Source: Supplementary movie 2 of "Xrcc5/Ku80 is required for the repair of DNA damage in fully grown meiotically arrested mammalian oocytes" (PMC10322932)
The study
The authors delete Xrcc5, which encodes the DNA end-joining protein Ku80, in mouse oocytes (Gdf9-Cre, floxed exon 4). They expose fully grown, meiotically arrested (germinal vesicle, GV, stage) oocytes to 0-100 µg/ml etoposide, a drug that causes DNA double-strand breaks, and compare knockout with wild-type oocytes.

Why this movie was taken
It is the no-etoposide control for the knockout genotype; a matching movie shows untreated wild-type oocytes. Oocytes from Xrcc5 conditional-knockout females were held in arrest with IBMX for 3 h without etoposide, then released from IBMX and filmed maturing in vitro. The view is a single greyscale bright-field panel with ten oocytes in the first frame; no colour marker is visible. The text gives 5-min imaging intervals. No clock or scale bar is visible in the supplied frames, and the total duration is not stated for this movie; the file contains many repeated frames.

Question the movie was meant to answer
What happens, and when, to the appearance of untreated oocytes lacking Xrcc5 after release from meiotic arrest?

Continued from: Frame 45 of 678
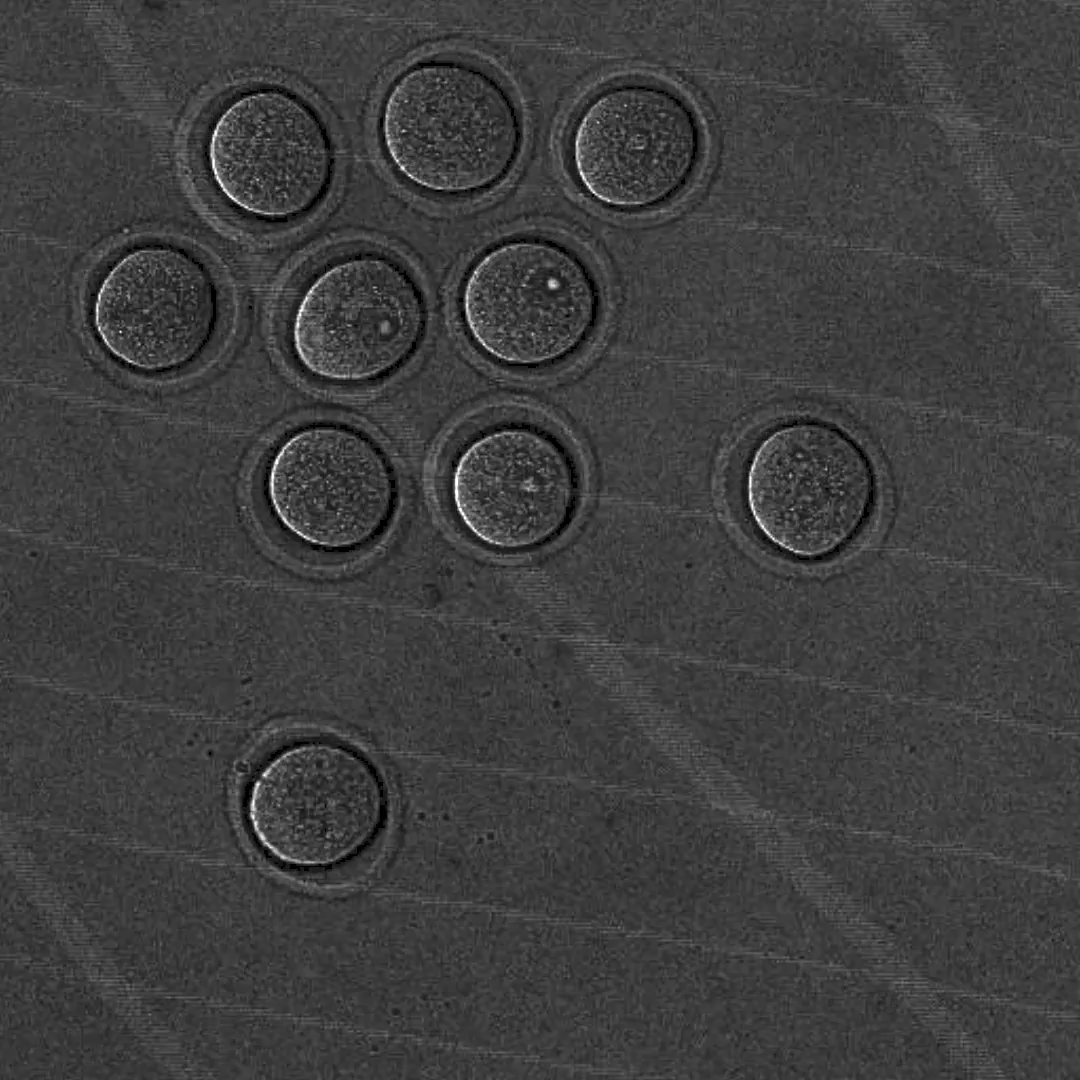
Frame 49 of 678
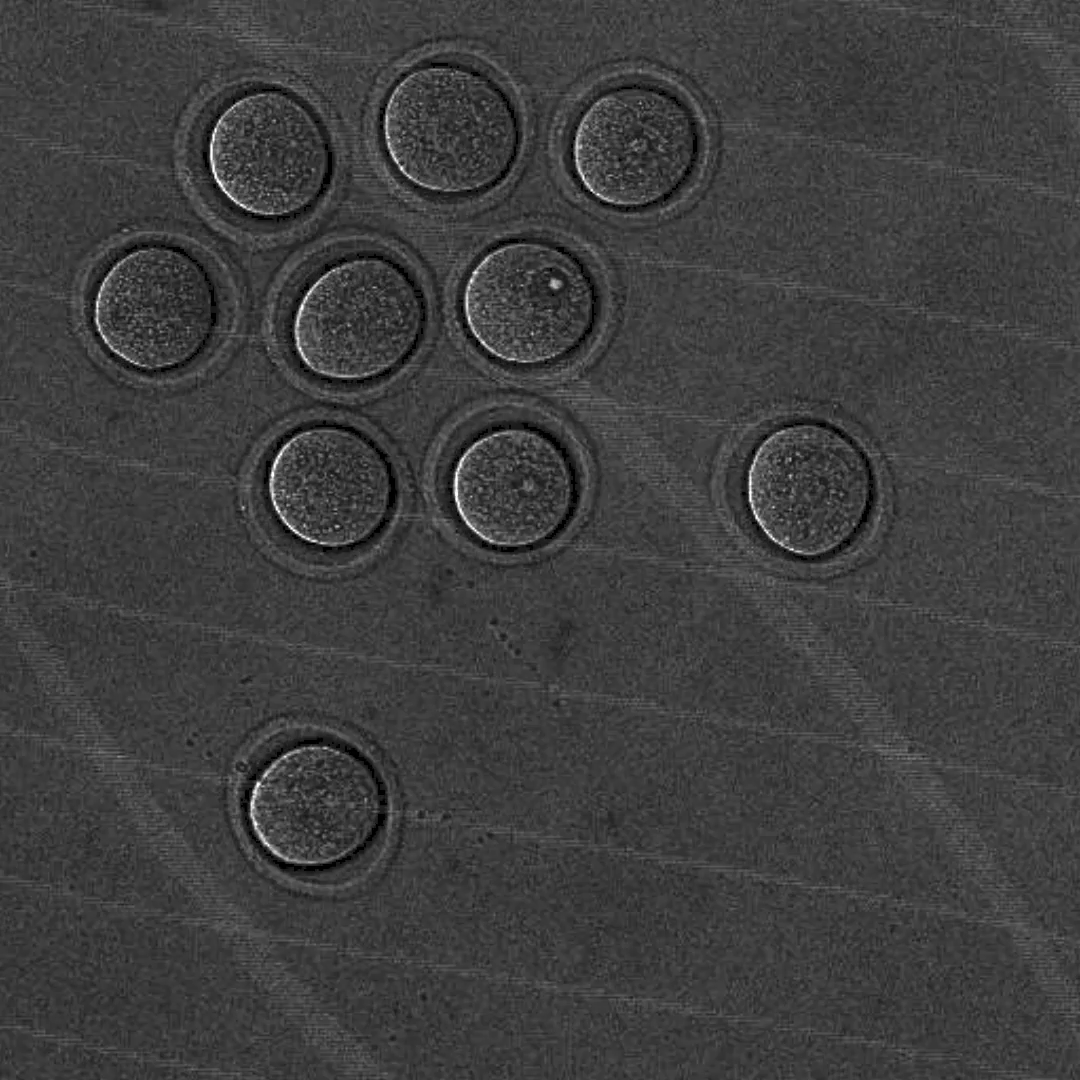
Germinal vesicle breakdown has probably now reached the elongated Ku80-deficient oocyte. Its smooth nuclear zone and dim nucleolus both vanish in a single step of about five minutes, leaving evenly granular cytoplasm within an unchanged, still misshapen outline. Losing nuclear zone and nucleolus together fits envelope opening, which in other oocytes lets cytoplasm and nucleoplasm mix while CDK1 drives nucleolar disassembly. A focus shift could add to the abruptness, but the neighbouring oocyte's nucleolus stays sharp at the same step.

That neighbour is now the only cell with a bright, compact nucleolus, and a faint arc beside it suggests that its nuclear boundary remains. In the oocyte below, the ragged nucleolus shrinks to a faint spot, consistent with continuing disassembly. The upper corner oocyte keeps a fainter nucleolus that comes and goes with focus, so its nucleus is probably still whole.

Losing Ku80 alone still does not appear to block meiotic resumption. No polar body is visible.

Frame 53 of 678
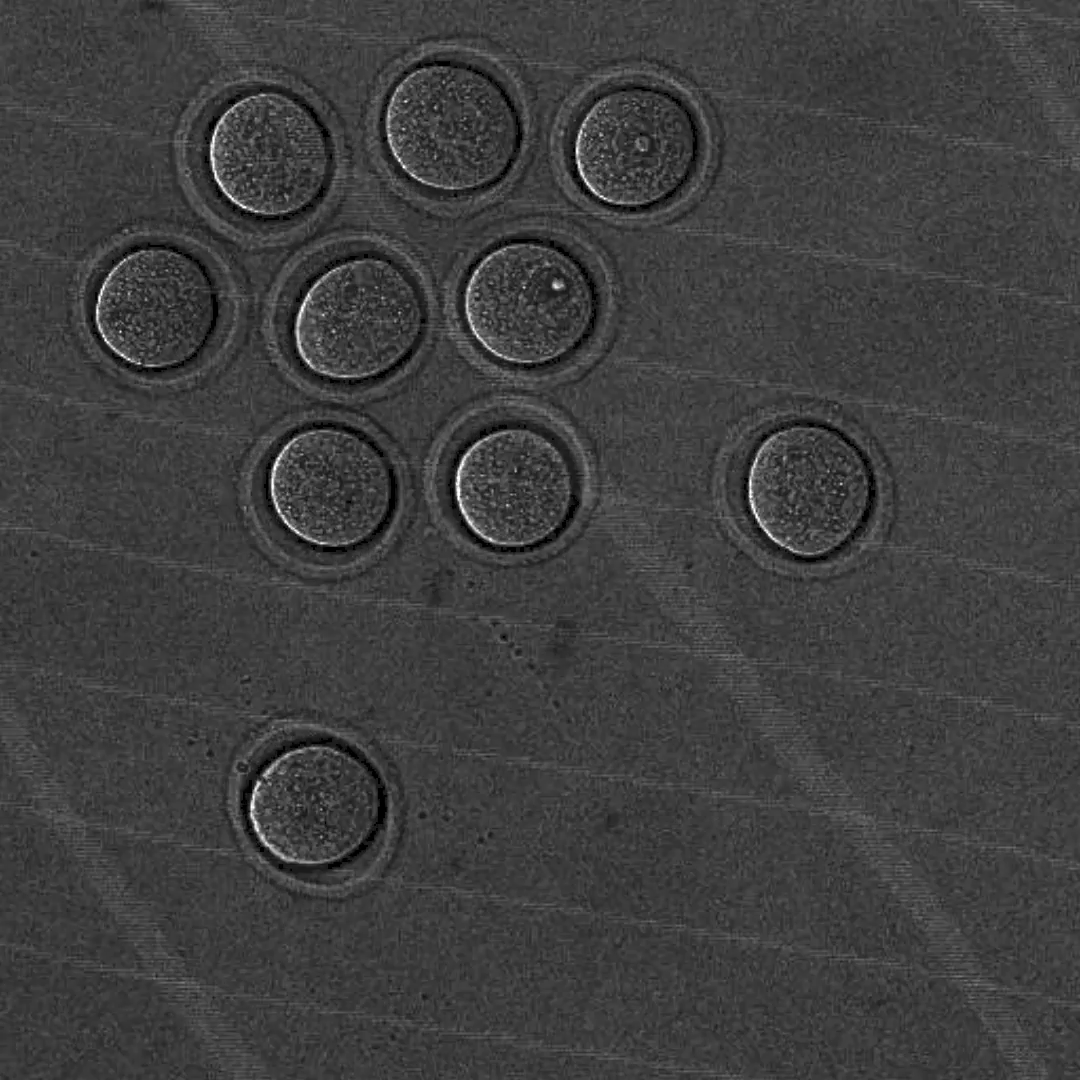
Germinal vesicle breakdown has probably reached another Ku80-deficient oocyte. In the lower cell of the group whose ragged nucleolus had shrunk to a faint spot, that remnant is now gone, leaving evenly granular cytoplasm. Its stepwise fading over several intervals fits nucleolar disassembly as CDK1 activity rises better than a single slip out of focus.

Two cells still hold a recognisable nucleolus. The elongated oocyte's neighbour keeps its bright, compact one, with a smoother zone beside it, so its nucleus is probably still intact. In the upper corner oocyte the nucleolus is again a small, distinct ring, which fits an intact nucleus passing through focus. The elongated oocyte shows no nucleolus; any faint smoother patch near its cortex could be nuclear contents that organelles have not yet filled.

Eight of the ten have therefore probably broken down within about 65 minutes of the first frame. Untreated wild-type oocytes in the companion movie, which starts the same way, lose their nucleoli over about the same time. The spread in timing persists without visible damage, and no polar body is evident.

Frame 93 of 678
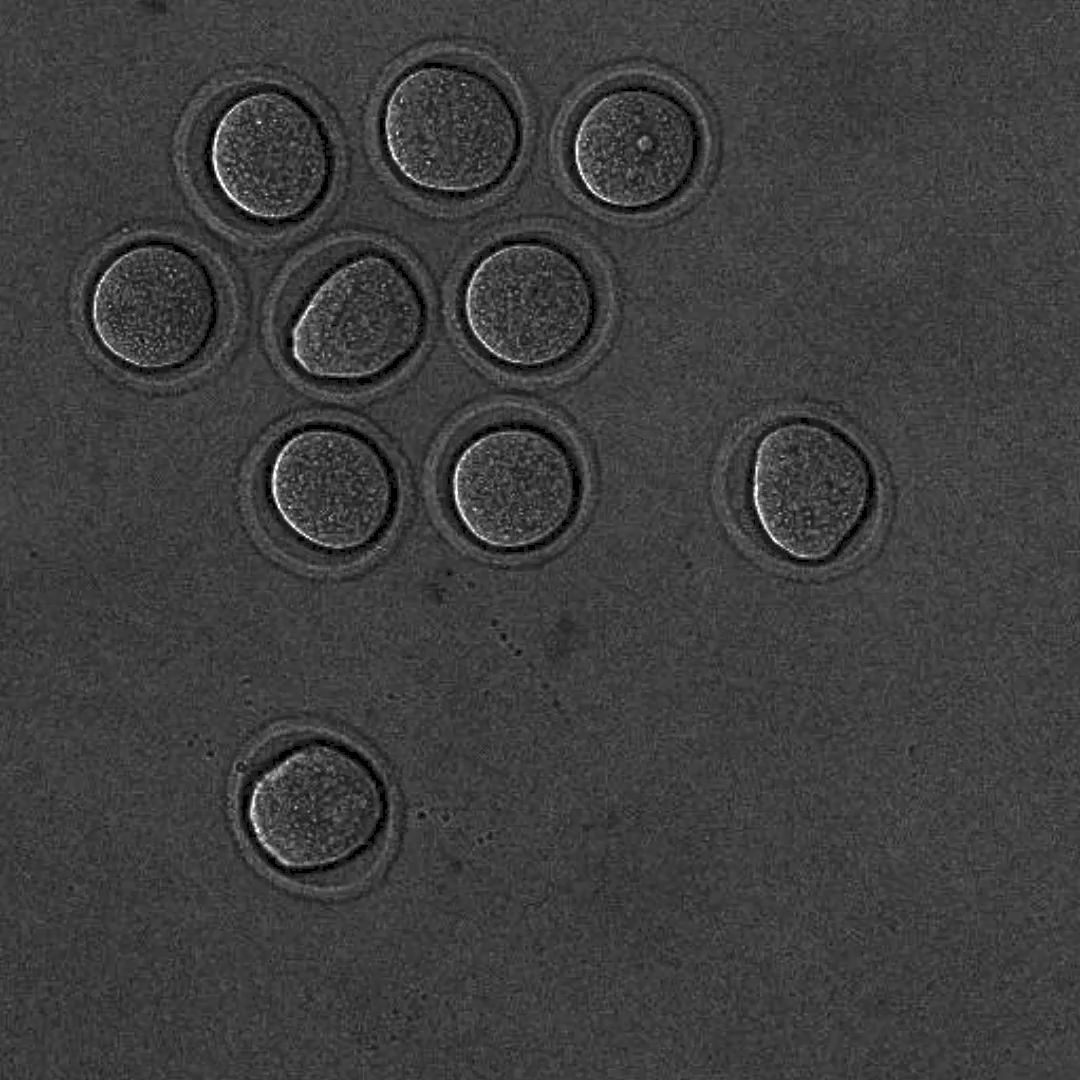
Germinal vesicle breakdown has probably reached the elongated oocyte's neighbour, the last cell with a bright nucleolus beside a smoother zone. Its nucleolus stays compact at first, drops abruptly to a faint trace and then disappears as the cytoplasm becomes evenly granular, about an hour and a half into the movie. Only the upper corner oocyte keeps a distinct nucleolus, so it is lagging or still arrested. One straggler among ten is not evidence of a Ku80 effect.

After that, cell shape changes most. The elongated oocyte flattens along one side and gains a sharp corner, the isolated oocyte beside the group flattens and becomes pointed again, and the solitary one turns angular. In other mouse oocytes the tight attachment to the zona is released soon after maturation is triggered (PMC5429605), and cortical tension falls during meiosis I (PMC7125192). A cell pulling away from the zona while still held at a few contacts would probably deform this way. Several untreated wild-type oocytes become at least as angular over the same period in the companion movie, so this is not a Ku80 defect. The lagging corner oocyte stays round, but so do several cells without a nucleolus. No polar body is evident.

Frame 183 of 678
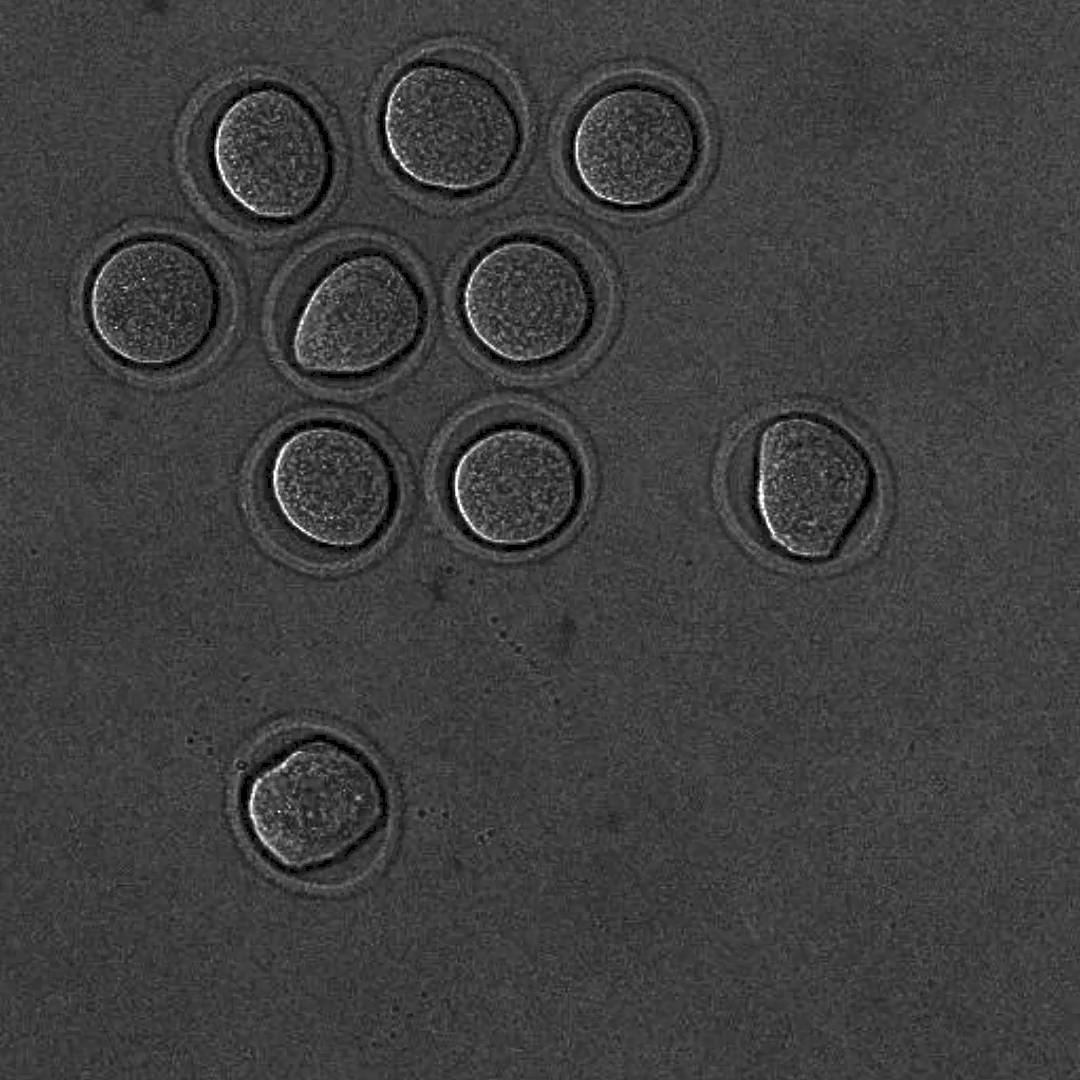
The last straggler has probably undergone germinal vesicle breakdown, so all ten Ku80-deficient oocytes now appear to have left prophase I. In the upper corner oocyte the nucleolus stays compact and distinct at first, dims to a faint trace midway through the interval, then disappears and does not return, while the cell outline stays round and sharp. This shows the cell was slow rather than permanently arrested, and that losing Ku80 alone does not prevent resumption. The oocytes are probably now building meiosis I spindles and attaching chromosomes, which bright-field does not resolve here.

Cortical deformation continues in a few cells. The isolated oocyte beside the group flattens further along two sides, and the solitary one gains a shallow notch. In the elongated oocyte the small blunt corner instead smooths into a tapered end, perhaps because a local zona contact let go. This fits a soft cortex with uneven attachments. No polar body is evident, and no cell looks fragmented.

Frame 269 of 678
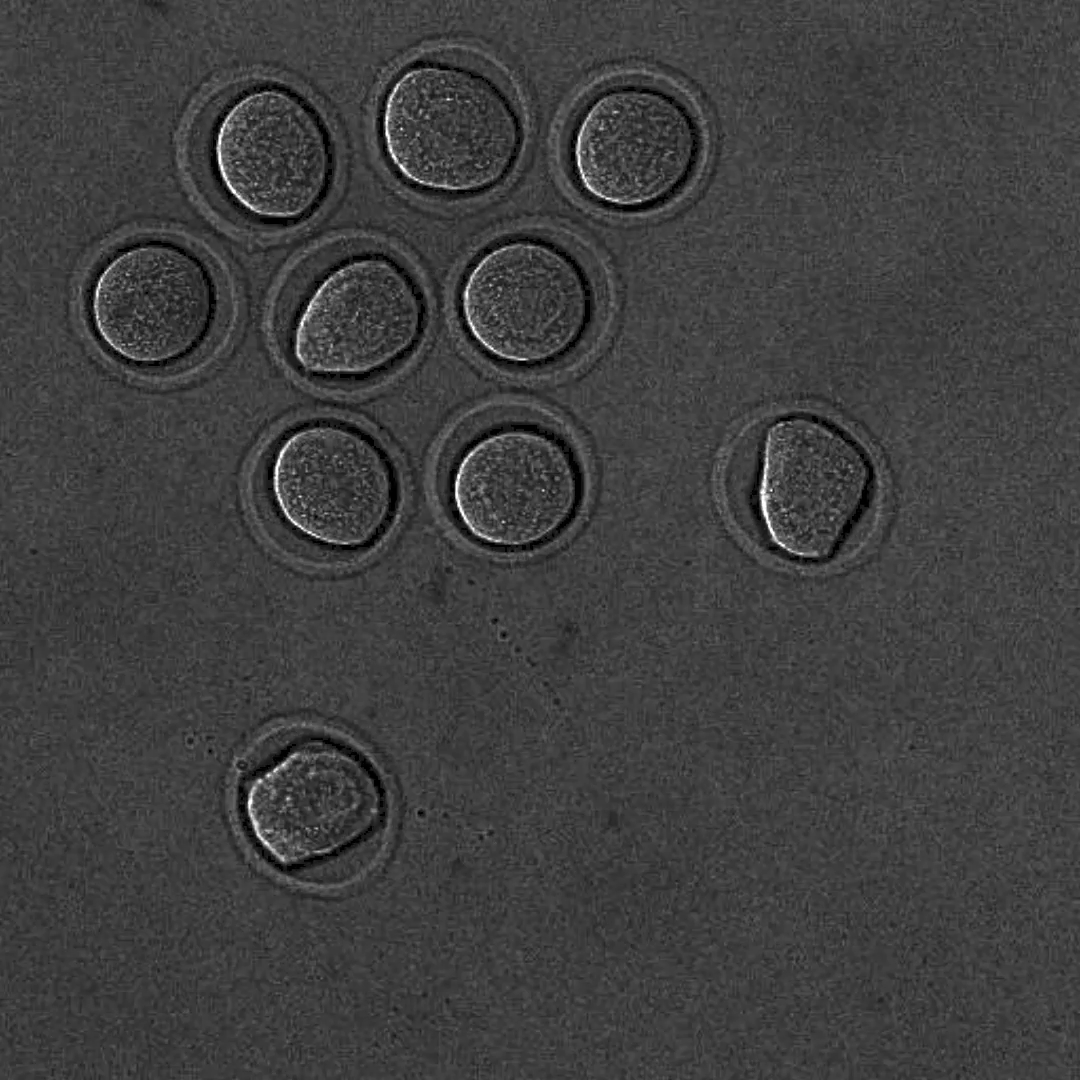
The Ku80-deficient oocytes are probably in prometaphase I, assembling spindles and reorganising the cytoplasm around them. In the solitary oocyte, and more faintly in the large upper oocyte and the round one beside the elongated cell, previously even granularity gives way late in the interval to a rounded central zone with a faint granular border. In other mouse oocytes, vesicular endoplasmic reticulum gathers around the forming spindle with a shell of mitochondria outside it (PMC6959240), and the spindle itself excludes large organelles; that would produce this pattern. A lingering GV is less likely because the zones appear after the nucleoli vanished and contain no nucleolus, although their low contrast leaves the identification tentative.

The zones still look roughly central, so there is no clear sign of spindle migration to the cortex. Most outlines change little: the isolated oocyte indents slightly along its flattened side, while the solitary one stays angular. The round oocyte at the group's outer edge starts to shrink, losing about 5% of its diameter inside an unchanged zona, so it is probably losing water. No polar body or fragmentation is visible, and the wait is expected while kinetochores attach and the spindle checkpoint restrains anaphase.

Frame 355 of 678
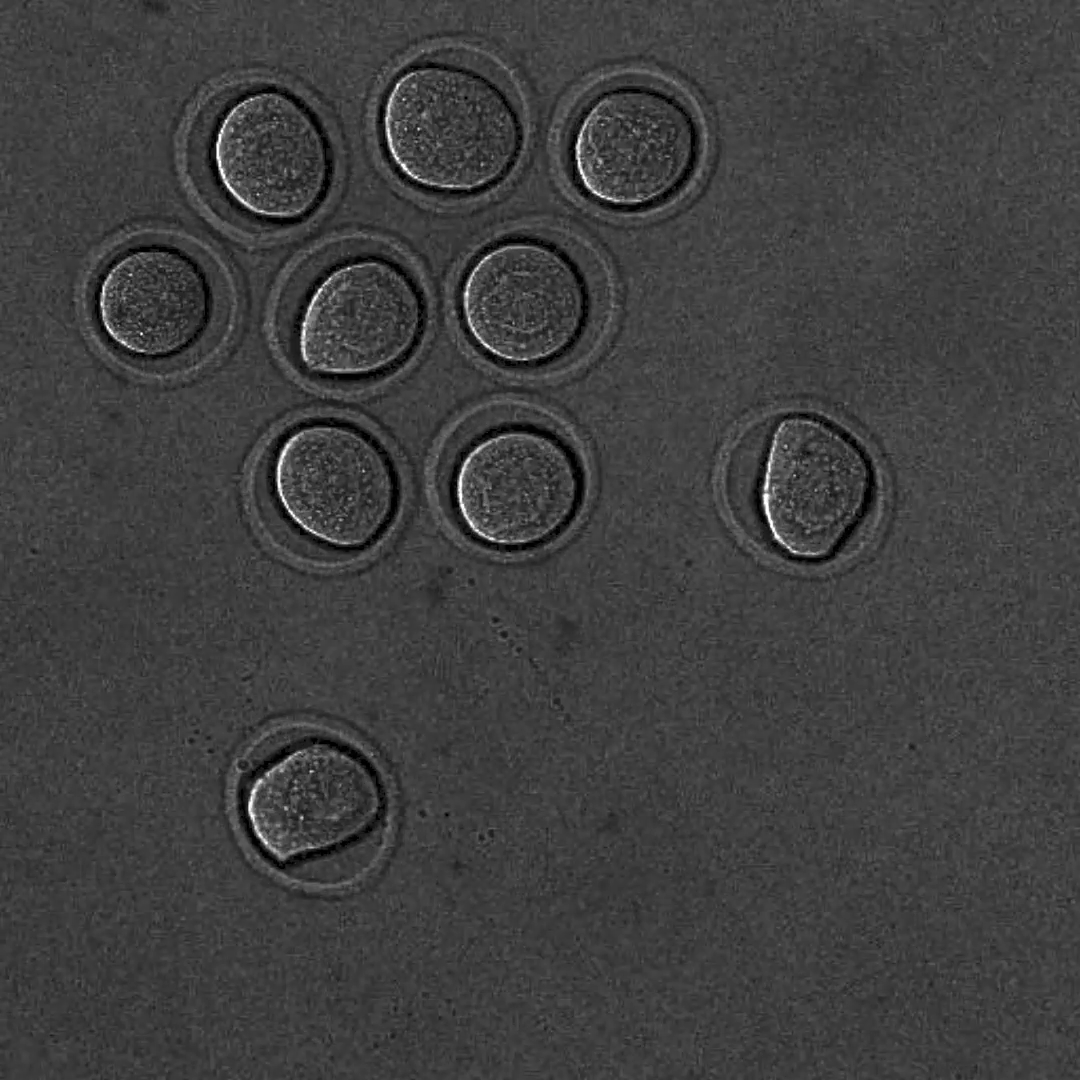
The Ku80-deficient oocytes are probably progressing through prometaphase I, with cytoplasm reorganising around the forming spindle in more of them. A rounded zone with a granular border becomes clear in the elongated oocyte midway through the interval, then in the upper oocyte beside the edge cell, and is sharper in the round neighbour and the isolated cell. Its cell-by-cell appearance after nucleolar loss supports organelles gathering around a spindle, though bright-field resolves neither spindle nor chromosomes. Untreated wild-type oocytes develop the same rings, so they do not depend on losing Ku80. The zones are not clearly at the cortex, and no polar body is visible.

The round oocyte at the group's outer edge keeps shrinking, by a further tenth in diameter spread over the whole interval, within an unchanged zona, and shows no clear central zone. It is probably losing water through altered membrane transport or early degeneration; one cell cannot implicate Ku80.

The solitary oocyte's notch fills in and the isolated oocyte's indentation smooths out, so those deformations were reversible, as a soft cortex with changing zona contacts would allow.

